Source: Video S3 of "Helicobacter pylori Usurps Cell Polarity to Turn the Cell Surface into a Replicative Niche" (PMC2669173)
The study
The authors film individual Helicobacter pylori, a bacterium that infects the human stomach, on cultured epithelial cells, and separately test how bacteria and host cells influence each other, including the role of the injected bacterial protein CagA.

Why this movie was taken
It is part of the basic live imaging of bacteria on host cells, made to see bacteria and cell borders together. The host cells are MDCK II (dog kidney epithelial) cells stably expressing the junction protein E-cadherin fused to RFP (red, marks cell-cell junctions). The bacteria are H. pylori strain G27-MA expressing GFP (green), not described as carrying any cagA mutation. Cells were infected on the microscope stage. Single panel, two-channel fluorescence; z-stacks were collected at each time point. The caption gives one image every 20 min over 6.9 h; with 19 frames in the file, this fits about 23 min per frame better. No clock or scale bar is visible in the frames checked.

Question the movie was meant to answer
Where are the bacteria relative to the cell junctions, and what happens to individual bacteria and the cells around them over several hours?

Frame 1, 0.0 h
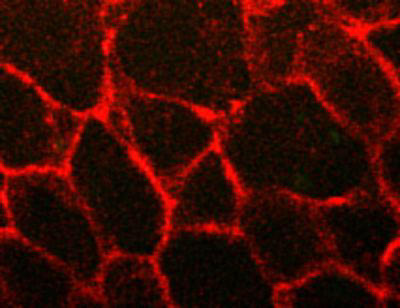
The MDCK cells form a closed epithelial sheet, each cell gripping its neighbours through E-cadherin, whose extracellular domains pair across the gap while its tail binds catenins and, through them, actin. E-cadherin–RFP therefore traces the lateral contacts, where the cells hold together just below the tight junctions that separate the apical surface from the tissue beneath. *H. pylori* normally meets such a sheet from its apical side: flagella bring it to the surface, adhesins anchor it, and a type IV secretion system can inject CagA, which in other work disturbs junctions and polarity. The experiment asks whether bacteria settle near these junctions, whether they persist or divide there, and whether the host cells change around them.

At the start the sheet is intact. E-cadherin outlines nearly every cell and is concentrated at several vertices where cells meet. Some borders are broad or faint, probably because the lateral membranes slope through the imaged depth, so this is not evidence of damage. Colonization is barely detectable: only very weak GFP patches lie over one large cell, away from its borders, with perhaps another near a contact on the opposite side of the field. These could be bacteria out of focus or swimming past, so stable attachment cannot yet be claimed.

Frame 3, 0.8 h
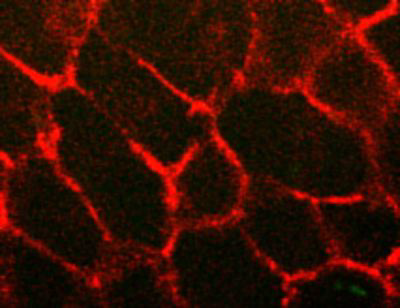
The epithelium is remodelling its contacts while staying closed. In the left half, the central cell has lengthened and now pushes a tip up between its two upper neighbours. Its contact with the upper-left cell has grown at the expense of the contact those neighbours shared, and the nearby vertex has shifted steadily with it. The small triangular cell beside it has rounded. Actomyosin tension and E-cadherin turnover probably drive this, as in uninfected MDCK sheets. It occurs far from any clear bacterium, so there is no reason to credit *H. pylori* or CagA.

E-cadherin has become patchier along some borders, and the upper part of the border between the central cell and its upper-right neighbour has nearly faded out. This could be clustering or membranes tilting out of the imaged depth, so it doesn't show broken adhesion.

Two of the early weak GFP patches, one over the large right-hand cell and one near the left contact, are still just detectable and the left one has travelled with its part of the sheet. They are therefore not simply swimmers passing by; they could be bacteria far out of focus or host autofluorescence. A brighter, rod-like GFP signal with a fainter companion now lies over a lower cell, inside its border and not on it. It is the first clear bacterium; one time point cannot establish attachment.

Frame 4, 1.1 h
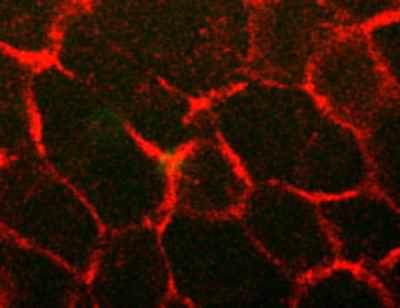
A bacterium has probably reached a cell junction for the first time: a blurred, still dim GFP signal now overlaps the dense E-cadherin at the vertex where the small rounded cell meets two larger neighbours. In other work, *H. pylori* often adheres near cell junctions, but its blur puts it out of the plane that shows the junction, so it may be landing or only passing above. A second, weaker and larger GFP haze over the cell to its left is probably a bacterium still farther from focus. The rod over the lower cell is no longer resolved; it may have swum off, or merely left the imaged depth.

The sheet keeps remodelling. E-cadherin has strengthened along one contact above the small cell, while a broad patch on the left has narrowed into a single line. The gap in the diagonal border leading up and left from the bacterium's vertex has widened, but that border was already fading by 0.8 h, before any GFP was there, so the bacterium did not start it. Cadherin turnover or tilting membranes could explain both gain and loss. The vertex itself was already E-cadherin-rich and keeps its Y shape, so there is no sign of local junction damage.

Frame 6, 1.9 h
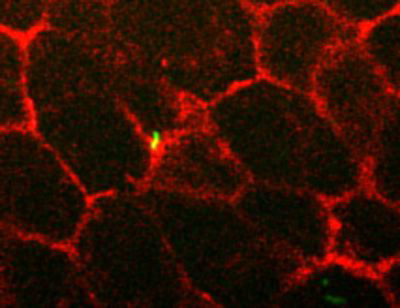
A bacterium now appears to be attached at the junction. GFP has stayed at the same E-cadherin vertex since 1.1 h, sharpening from a faint smudge into a bright rod, and has moved with the vertex as the surrounding cells shifted. A swimmer passing above would not follow the tissue for about 45 minutes, so adhesins are probably holding it to the host surface. One end overlaps E-cadherin and the other now projects beyond the vertex. The longer, slightly bent profile could mean growth toward division, but also a rod tilting into the imaged depth or a second bacterium arriving.

Two weaker GFP signals, one short and one long, lie over a cell at the lower right, away from its borders, so not every visible bacterium is at a junction. This is the cell that carried the rod and its faint companion at 0.8 h, and a blurred glow lay over it at 1.5 h. The same pair has probably stayed on this cell, shifting position and going out of focus in between, although replacement by new arrivals is possible.

The sheet is deforming unevenly, the left side moving more than the right. E-cadherin is broader and more diffuse around the small cell, but also faint along borders away from the bacterium. Sloping membranes or cadherin turnover fit better than local damage, and the occupied vertex remains E-cadherin-rich.

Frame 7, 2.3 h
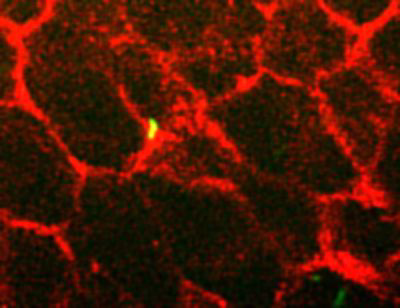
The bacterium is holding its place at the junction, which strengthens the case for attachment. It has travelled with the occupied vertex as the left side of the sheet shifted and has hardly rotated. More of its curved body now overlaps E-cadherin, where one end projected before, but E-cadherin is brighter and broader across the whole field in this frame, so this need not mean that it settled along the contact. It remains a single rod, about a tenth longer than at 1.9 h, consistent with slow growth but not yet with division.

The two GFP signals over the lower-right cell have also persisted, still inside its border. The longer one has swung from lying flat to nearly upright, as a bacterium tethered at one end might, although replacement by another swimmer is possible.

The cell left of the occupied vertex has shortened as its lower contact moved up, and the small cell has flattened. E-cadherin now bridges the earlier gap along that lower contact, supporting sloping membranes over broken adhesion. Borders have brightened far from bacteria too, so this is not a local response to infection.

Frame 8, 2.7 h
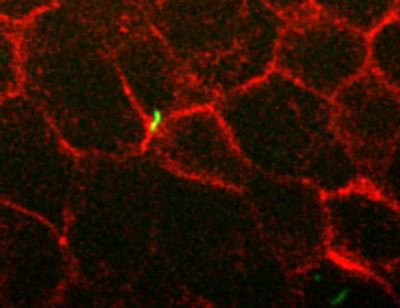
The attached bacterium stays anchored at the small cell's junction while the epithelium keeps its contacts around it. The lower half of its body still overlaps E-cadherin, but the upper half again projects over the neighbouring cell. It has turned by only about 12 degrees since 2.3 h, so it is held firmly along its length or at one end with little freedom. It is now nearly a fifth longer than at 1.9 h, as expected of a bacterium growing toward division, and the slight kink in its middle could be the start of a division constriction or simply its natural curve.

E-cadherin around the small cell has resolved from patchy bands into thinner lines, and the cell now looks taller, so its earlier flattening may have been partly sloping membrane. Borders have also thinned far from bacteria, so a change in imaged depth probably contributes. The occupied contact remains continuous, with no sign of local junction loss.

Over the lower-right cell, the short GFP signal has stayed put while the longer one has tilted again, strengthening the case for a tethered bacterium away from a junction.

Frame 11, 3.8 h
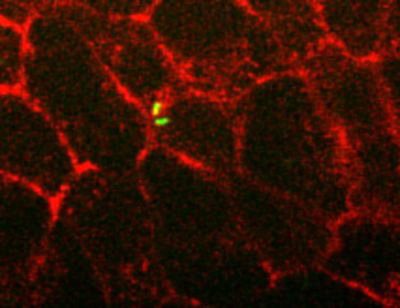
The attached *H. pylori* has very probably divided at the junction. Its single rod bent more sharply at mid-body, then by 3.5 h became two shorter rods meeting end to end at an angle, as expected once FtsZ-directed septation cuts a cell in two. The two were equal in length, each a little over half the parent, and their combined GFP matched the parent's, so a second bacterium landing there is unlikely. This makes the kink at 2.7 h more likely an early constriction. Both daughters have stayed: one overlaps E-cadherin, while the other now extends over the small cell. Each is about 8% longer than at 3.5 h, perhaps already growing. The host surface evidently supports both adhesion and replication, but nothing here shows whether CagA helps.

E-cadherin beside the pair thickened, then thinned, and the small cell's upper contact became diffuse. Distant borders fluctuated too, and the sheet stays closed, so local junction damage isn't shown.

Of the lower-right bacteria, the long rod had reached the edge of the field by 3.1 h and was carried out of view, while the short one was still faintly visible in place at 3.5 h and has dimmed to a trace, as a bacterium leaving the imaged depth would.

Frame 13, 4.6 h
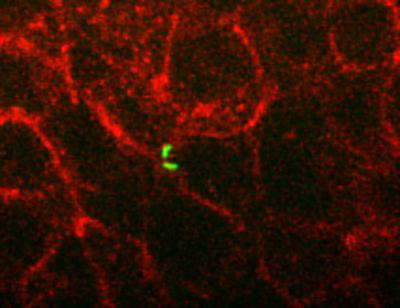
The two daughters are staying attached together: they remain beside the small cell as this part of the sheet slides downward, so neither has used its flagella to leave since division. A clear gap now separates them, which strengthens the case for completed division over one sharply bent bacterium. Both rods are about a tenth longer than at 3.8 h and the upper one is more hooked, suggesting that both are growing, though no new constriction is visible. A faint, round GFP haze over the upper neighbour at 4.2 h was gone by 4.6 h, consistent with an out-of-focus visitor.

E-cadherin is now faint beside the pair, and the short contact running down from their vertex has been hard to see since 4.2 h. Borders on the far right faded too, so changing depth remains likelier than bacterial junction damage.

The upper neighbour now has a rounded outline. On the left, two vertices have drawn together as the contact between them shortened, probably through actomyosin tension. Both occur away from the pair, so neither can be assigned to CagA.

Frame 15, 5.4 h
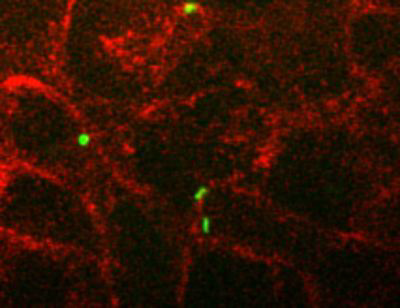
The two daughters have separated along the host junction while both remain attached. The distance between their centres has roughly doubled since 4.6 h, opening fastest by 5.0 h, and both have moved with the sheet as it slid down and to the right. A short E-cadherin contact now links them, one near each end, and the lower rod has turned to lie nearly parallel to it. Slow bacterial movement along the contact or lengthening of the contact itself could have parted them. Neither shows clear new division.

The contact running down from their lower vertex is visible again, so its earlier disappearance was not lasting junction loss. E-cadherin has become diffuse around the upper neighbour, whose rounded outline is gone, but distant borders blurred too; changing depth remains likely.

Two more GFP signals have appeared. The round one beside the left cell's border is probably a newly arrived bacterium seen end-on, or a coccoid form. The other, over dense E-cadherin at the top, may have been carried into view already attached.

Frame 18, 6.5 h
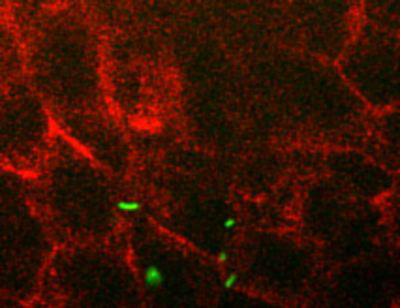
The *H. pylori* at the junction has grown from two to three, very probably because the upper daughter divided again. By 5.8 h two very short rods, each a little over half its former length and together carrying the same GFP, lay in line along the contact where it had been, while the lower rod kept its length; a newcomer is unlikely but can't be excluded. The divided rod was only about two-thirds as long as the founder at its division, so it may have been partly tilted out of the plane. All three have since travelled with the sliding sheet while spreading apart. At 6.5 h the middle one sits on an E-cadherin vertex with the lower one close by, while the upper one lies nearly two founder lengths away: a small, loose colony around this junction. The middle and lower rods have dimmed by about 40% since 5.8 h while the upper one has not, so bleaching is unlikely; they may lie deeper now, or be losing GFP.

The round signal by the left cell was probably a rod standing on end: it kept its place at that cell's corner as the sheet slid, then tilted, and now lies flat near the vertex below. This makes the coccoid reading unlikely. Another, out-of-focus signal has stayed over the cell below since 5.8 h, suggesting tethering. The bacterium at the top vanished by 5.8 h.

E-cadherin borders sharpened across the field, then blurred again by 6.5 h, which fits changing depth. Since 5.8 h one upper cell has held dense, patchy E-cadherin in its interior, away from any resolved bacterium. The contact reaching the colony remains visible, so junction loss isn't shown.

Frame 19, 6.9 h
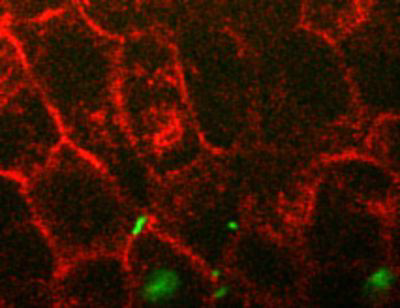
The junctional *H. pylori* persist to the end as three, with no clear new division, but the group is loosening. The middle bacterium stays with its E-cadherin vertex as the sheet slides, and the lower one remains close beside it, though dimmer again. The upper one barely moved, so it now lies about two and a half founder lengths from that vertex, either because it is attached to a neighbour that moved differently or because it is drifting on its own.

The rod by the left cell has swung by roughly 60 degrees while moving with the vertex there, as expected if adhesins tether it and leave it free to pivot. The out-of-focus signal is still over its cell, but has become larger, elongated and more than twice as bright in total, so it may have turned or been joined by another bacterium. Another has appeared at the lower right; its attachment is unknown.

E-cadherin has sharpened again into continuous lines, including at both occupied vertices, supporting focal change over junction loss. The patchy, ring-like signal inside the upper cell persists and could be internalised cadherin or folded membrane. After 6.9 h, bacteria have persisted and probably multiplied at a junction without visibly opening the sheet; subtler CagA effects remain untested here.

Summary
MDCK cells hold a closed sheet together through E-cadherin contacts that they keep remodelling, and *H. pylori* can use this living surface as a place to adhere and multiply. Very faint early GFP patches partly persisted and are unresolved; a clearer pair at 0.8 h probably stayed over one lower-right cell, in and out of focus, until it was lost from view around 3.8 h. From 1.1 h a blurred signal overlapped an E-cadherin-rich vertex, and by 1.9 h it was a clear rod travelling with that vertex, so adhesins probably held it to the host. It lengthened through 2.7 h and very probably divided by 3.5 h, its GFP shared equally between two rods. The daughters stayed and had moved apart along a contact by 5.4 h. A third bacterium was present by 5.8 h, very probably from a second division. At 6.9 h all three persisted but were loosely spaced, while another rod, present by the left cell since 5.4 h, sat at a vertex. Meanwhile vertices shifted, contacts lengthened or shortened and the sheet slid, probably under actomyosin tension. E-cadherin blurred and sharpened across the field, which fits changing depth better than junction loss.

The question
The movie answers partly. Some bacteria persist at or beside junctions: the first from 1.1 h (clear at 1.9 and 2.7 h), its probable daughters at 5.4 h, and the left-hand rod from 5.4 to 6.9 h. Others lie over cells away from borders (0.8, 1.9, 2.7 and 6.9 h), so location is not exclusive, and too few bacteria are visible to show a preference. Attachment and division are well supported for one founder, and GFP and length also favour descent of the third from the upper daughter. Surrounding cells change shape but stay joined, with no visible local opening; the border that faded beside the occupied vertex began fading before the bacterium arrived. Without uninfected or *cagA*-mutant comparisons, or visible depth, neither CagA effects nor apical position can be judged.

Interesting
1. The sister bacteria may divide out of step. By 5.8 h the upper daughter had apparently become two short rods, about 2.3 h after its birth, while the lower kept its length to the end. It divided at only about two-thirds of the founder's final length. This could reflect unequal pole inheritance, local nutrients, a tilted rod that looked short, or an undetected newcomer. Confidence is moderate. Filming every 2–5 min in three dimensions with a septum marker such as FtsZ would test it.

2. Attached rods pivot while their site holds. The long rod over the lower-right cell swung repeatedly from 1.9 to 3.1 h, and the left-hand rod went from round to flat to steeply tilted by 6.9 h, whereas the junctional founder turned by only about 15 degrees. Adhesion may be concentrated at one pole in some bacteria and spread along the body in others. Confidence is moderate. Faster three-dimensional imaging of adhesin and flagellar mutants, with poles labelled, would test it.

3. One upper cell contains a dense, patchy E-cadherin signal from 5.8 h, ring-like at 6.9 h. It could be internalised cadherin or a folded or sloping membrane, and no resolved bacterium touches it. Confidence is low. Surface-only E-cadherin labelling, endosome markers and uninfected controls would separate these.

